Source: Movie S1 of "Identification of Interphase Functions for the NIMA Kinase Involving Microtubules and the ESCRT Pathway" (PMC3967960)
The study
NIMA is a protein kinase of the filamentous fungus A. nidulans, known for its role in entry into mitosis at the nucleus. The authors combine genetics with live imaging to ask whether it also has a role at other times and places in the cell. Hyphae are long tubular cells that extend at their tips and contain several nuclei in a common cytoplasm.

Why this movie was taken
To follow NIMA at its normal level in a living cell. NIMA was replaced at its own gene locus by a functional NIMA-GFP fusion (strain probably KF45, as in the related figure; no drug treatment is mentioned). Images are from spinning disc confocal live imaging. It is a single grey-scale panel, presumably the GFP signal, where brighter means more NIMA-GFP. The field is a very small crop, 43 by 18 pixels, showing the end region of one hyphal cell. There are 50 frames, 30 s apart, covering 25 min. No scale bar or clock is known for the movie.

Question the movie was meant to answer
Where in the hyphal cell is NIMA-GFP found, and does its distribution change over time?

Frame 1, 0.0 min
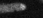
This is the growing end of an Aspergillus nidulans hypha, a tubular cell whose several nuclei share one cytoplasm. Such cells lengthen only at the apex: in other work, microtubules running along the hypha deliver secretory vesicles toward the tip, and actin helps focus their fusion there, so new membrane and wall are added at the dome. NIMA is best known for driving nuclei into mitosis. Here its own gene carries GFP, so the signal reports where the kinase sits at its normal level, and the movie asks whether it also occupies places unrelated to nuclear division.

At the start, NIMA is already polarised. It is concentrated in a cap filling the last stretch of the cell at the apex, clearly brighter than the cytoplasm behind, where a weaker, uneven pool extends back along the hypha. The cap suggests that something at the apex binds or retains NIMA, perhaps microtubule ends or the secretory machinery, though one marker at this resolution cannot say which. No nucleus stands out as strongly loaded with NIMA, so nothing here indicates mitosis; the fainter gaps in the cytoplasm could be organelles that exclude it. The medium ahead of the tip is empty, and one frame cannot show whether the cell is extending.

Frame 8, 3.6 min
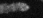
The hypha is growing, and NIMA stays with the tip as it advances. In 3.6 min the apex has moved forward by roughly two-fifths of the cell's width, so new membrane and wall are being added at the dome, which now tapers more.

Within this apical zone NIMA keeps rearranging. The compact cap gives way to patches along the flanks of the dome, at times around a dimmer core, then to a thin peripheral band, and now to a spot at the very apex with weaker patches behind it. Each pattern lasts only a frame or so, including a strong spot on one shoulder at 2.6 min, so NIMA probably exchanges quickly rather than sitting in a fixed scaffold. Growing microtubule ends reaching the cortex and then shrinking would fit, since in other work they turn over faster than 30 s sampling can follow; cortical secretory or endocytic sites, or movement through the focal plane, remain possible. Still, no nucleus accumulates NIMA.

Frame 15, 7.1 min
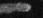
NIMA now sits mainly against the front of the dome while the hypha keeps extending slowly, the apex gaining about one-fifth of a cell width. The kinase first forms a crescent with two stronger patches on the shoulders, breaks into weaker spots, then lines the dome again. At 6.6 min it reaches its strongest accumulation so far, at the apex; 30 s later that has largely dispersed, leaving a faint apical band and one bright cortical spot on the flank.

Such a rise and fall is probably too quick for synthesis and destruction, so NIMA is more likely delivered, briefly held and released, though focus shifts could add to it. Several microtubule ends arriving together and then shrinking could produce a burst like this, but vesicle-linked binding could too. Growth continues whether the cap is strong or weak, so frame-by-frame NIMA level does not visibly set its pace.

The dome soon looks rounded again, so the taper noted earlier was not lasting. Still no nucleus fills with NIMA.

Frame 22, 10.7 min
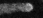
The hypha keeps extending, about a quarter of a cell width, with most of the advance after 8.2 min, and NIMA repeatedly regroups within the dome. The flank spot persists at 7.7 min, then a strong streak lies along that shoulder at 8.2 min with a weaker patch opposite and little NIMA at the apex between them. Both shoulders remain loaded at 9.2 min, so some cortical accumulations last a minute or more, longer than the single frame I suggested earlier.

NIMA then forms a ring around a dim core, gathers at the extreme apex at 10.2 min as the dome becomes pointed, and returns to a ring. The elongated streak fits NIMA on microtubule ends sliding along or pausing at the cortex, but does not prove it. The core may be a vesicle cluster or organelle that excludes NIMA; the ring closes behind it, so membrane binding alone would not explain the pattern. No nucleus visibly accumulates NIMA.

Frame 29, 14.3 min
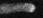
The hypha extends fairly steadily, gaining about a quarter of a cell width, while NIMA is repeatedly redistributed around its front. The ring shrinks to a small, lopsided loop by 11.2 min and is gone at 11.7 min, when NIMA instead sits in two strong spots on opposite shoulders. This makes a stable organelle filling the core, which I raised earlier, less likely.

By 12.2 min both spots have largely dispersed, yet growth continues. At 13.3 min NIMA forms an intense streak beside the apex, which gives way to a spot farther back on the same shoulder at 13.8 min, then to a broader cap. Microtubule ends reaching the cortex, sliding along it and shrinking could produce this sequence, but release and rebinding would look similar. The tip does not visibly turn toward the loaded shoulder.

Smaller patches also appear on the opposite flank behind the dome, possibly cortical endocytic sites or other microtubule ends. No nucleus visibly fills with NIMA.

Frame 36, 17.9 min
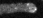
NIMA empties from the apical cap and then reassembles from one side, while the hypha lengthens by about one-sixth of a cell width. The cap breaks up by 14.8 min and is weak at 15.3 min, with only a modest patch left on one shoulder. That shoulder surges within 30 s: at 15.8 min NIMA forms an intense streak there and along the flank behind, which extends farther back by 16.3 min. It then condenses on the shoulder, spreads across the front at 17.3 min and ends as a strong apical spot beside a small dim core. Movement toward the apex after 16.3 min fits NIMA on microtubule ends sliding along the cortex, though successive binding at neighbouring sites would look similar. The apex now leans slightly toward the flank that was loaded, but it was already skewed before that flank filled, so NIMA did not clearly steer it.

On the opposite flank, a spot stays at one place through nearly every frame while the tip advances. That suggests a cortical site fixed to the cell side. A single endocytic patch is an unlikely explanation, because actin stays in such patches only about 13 s and the endocytic collar moves forward with the tip (PMC12422587); repeated microtubule capture at one site is possible. A lone spot deeper in the cytoplasm at 17.9 min could be a microtubule end or a spindle pole body; still no nucleus visibly fills.

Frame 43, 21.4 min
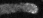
NIMA concentrates repeatedly on one shoulder of the dome while the hypha extends by about one-seventh of a cell width, mostly after 18.9 min. The apical spot gives way at 18.4 min to an intense crescent ending in that shoulder. Two shoulder spots follow, then a thinner band around much of the dome at 19.4 min. By 20.9 min most of this has dispersed, and NIMA then reappears as scattered cortical spots. Several microtubule ends arriving and shrinking independently would fit, though vesicle-linked binding remains possible.

The dome fills out toward the more heavily loaded shoulder, and the cell end now curves that way. This is the clearest association yet between NIMA and growth direction, but NIMA could be following microtubules or secretion already biased there.

On the opposite flank, NIMA reappears intermittently near the same place, supporting a fixed cortical site. The deep spot fades within 30 s, favouring something transient or moving out of focus. No nucleus visibly fills with NIMA.

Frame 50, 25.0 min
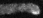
NIMA disperses from the apex and then builds up on the shoulder toward which the cell is bending, as the hypha extends about one-fifth of a cell width. It forms a broad apical cluster at 21.9 min, shrinks to a small spot on a pointed apex by 22.4 min, briefly patches the apex again at 23.0 min and is modest at 23.5 min. The shoulder then reloads within 30 s, NIMA lines the front around a dimmer core at 24.5 min, and it ends as a strong patch along that shoulder and flank.

The cell end curves farther that way, strengthening the association with growth direction. Since the bend began earlier, NIMA could simply be following microtubules or secretion already biased there; testing cause would require disturbing it. On the opposite flank, the place that NIMA marked from 13.3 to 21.4 min now stays dim as the apex moves on. The fixed site was therefore real but temporary, perhaps losing NIMA as it fell farther behind the dome.

Across 25 min, NIMA stayed enriched at the growing tip while constantly redistributing, with no nucleus visibly filling. That fits a role at the tip outside mitosis, but localisation alone does not prove it.

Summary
An Aspergillus hypha grows by adding membrane and wall at its apex. In other work, microtubules deliver the secretory vesicles and actin helps focus their fusion. Here the hypha lengthened by about 1.6 cell widths in 25 min, fastest in the first 3.6 min, and NIMA stayed enriched at the tip as it advanced. NIMA began as a compact cap at 0 min, then shifted among crescents, shoulder spots, streaks and rings around a dim core. It surged at the apex at 6.6 min and largely dispersed within 30 s, lined one shoulder at 13.3 min, and emptied from the cap at about 15.3 min before surging back along that shoulder and flank at 15.8 min. From 12.8 min this shoulder carried more NIMA than the opposite one in nearly every frame, and the cell end curved increasingly that way, by about 12 degrees, from about 15 to 25 min. Such turnover suggests exchange with a cytoplasmic pool, probably through growing and shrinking microtubule ends. In the study's companion movies, ectopically expressed NIMA-GFP forms moving comets that overlap the plus-end protein EB1, and comets reaching the apex make similar spots and split crescents. Here, at the normal level and 30 s sampling, no comet can be followed, so vesicle-linked or cortical binding and focus shifts remain possible.

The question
The movie partly answers it. NIMA-GFP is enriched at the growing tip, with a weaker, uneven pool along the cell and occasional spots behind the dome. This is clear from the cap at 0 min, the front and flank at 7.1 min, the broad cap at 14.3 min, the apical spot at 17.9 min and the loaded shoulder at 25.0 min. Its distribution does change, often between frames 30 s apart, while tip enrichment persists. No nucleus visibly fills with NIMA, but without a nuclear marker I cannot fix the cell-cycle stage. One cell and one marker cannot show what NIMA binds or whether it acts there.

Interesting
NIMA favours the shoulder toward which the cell end curves, from 12.8 min, about when the bend starts to grow, through 25.0 min. It might help set growth direction, or follow microtubules or secretion already biased there. The association is moderately clear, but frame-to-frame loading does not predict turning, and the cause is unknown. Inhibiting NIMA acutely while tracking curvature and a vesicle marker would test this.

Growth continues whether apical NIMA is strong or weak, as after the 6.6 min burst and through the dispersal by 12.2 min. NIMA may therefore regulate tip organisation without setting the instantaneous growth rate. I am moderately sure, given one cell and 30 s sampling. Faster volume imaging of NIMA at its normal level with EB1, followed by brief microtubule depolymerisation, would test whether microtubule ends supply the tip pool.

On the opposite flank NIMA marks nearly the same place, with gaps, from 13.3 to 21.4 min while the tip moves on, then it disappears there. The site is well supported; its identity is not. A single endocytic patch is unlikely, since actin stays in these about 13 s and their collar advances with the tip (PMC12422587). A cortical anchor that repeatedly captures microtubule ends is one guess; imaging with EB1 and the actin-patch marker AbpA could separate these.

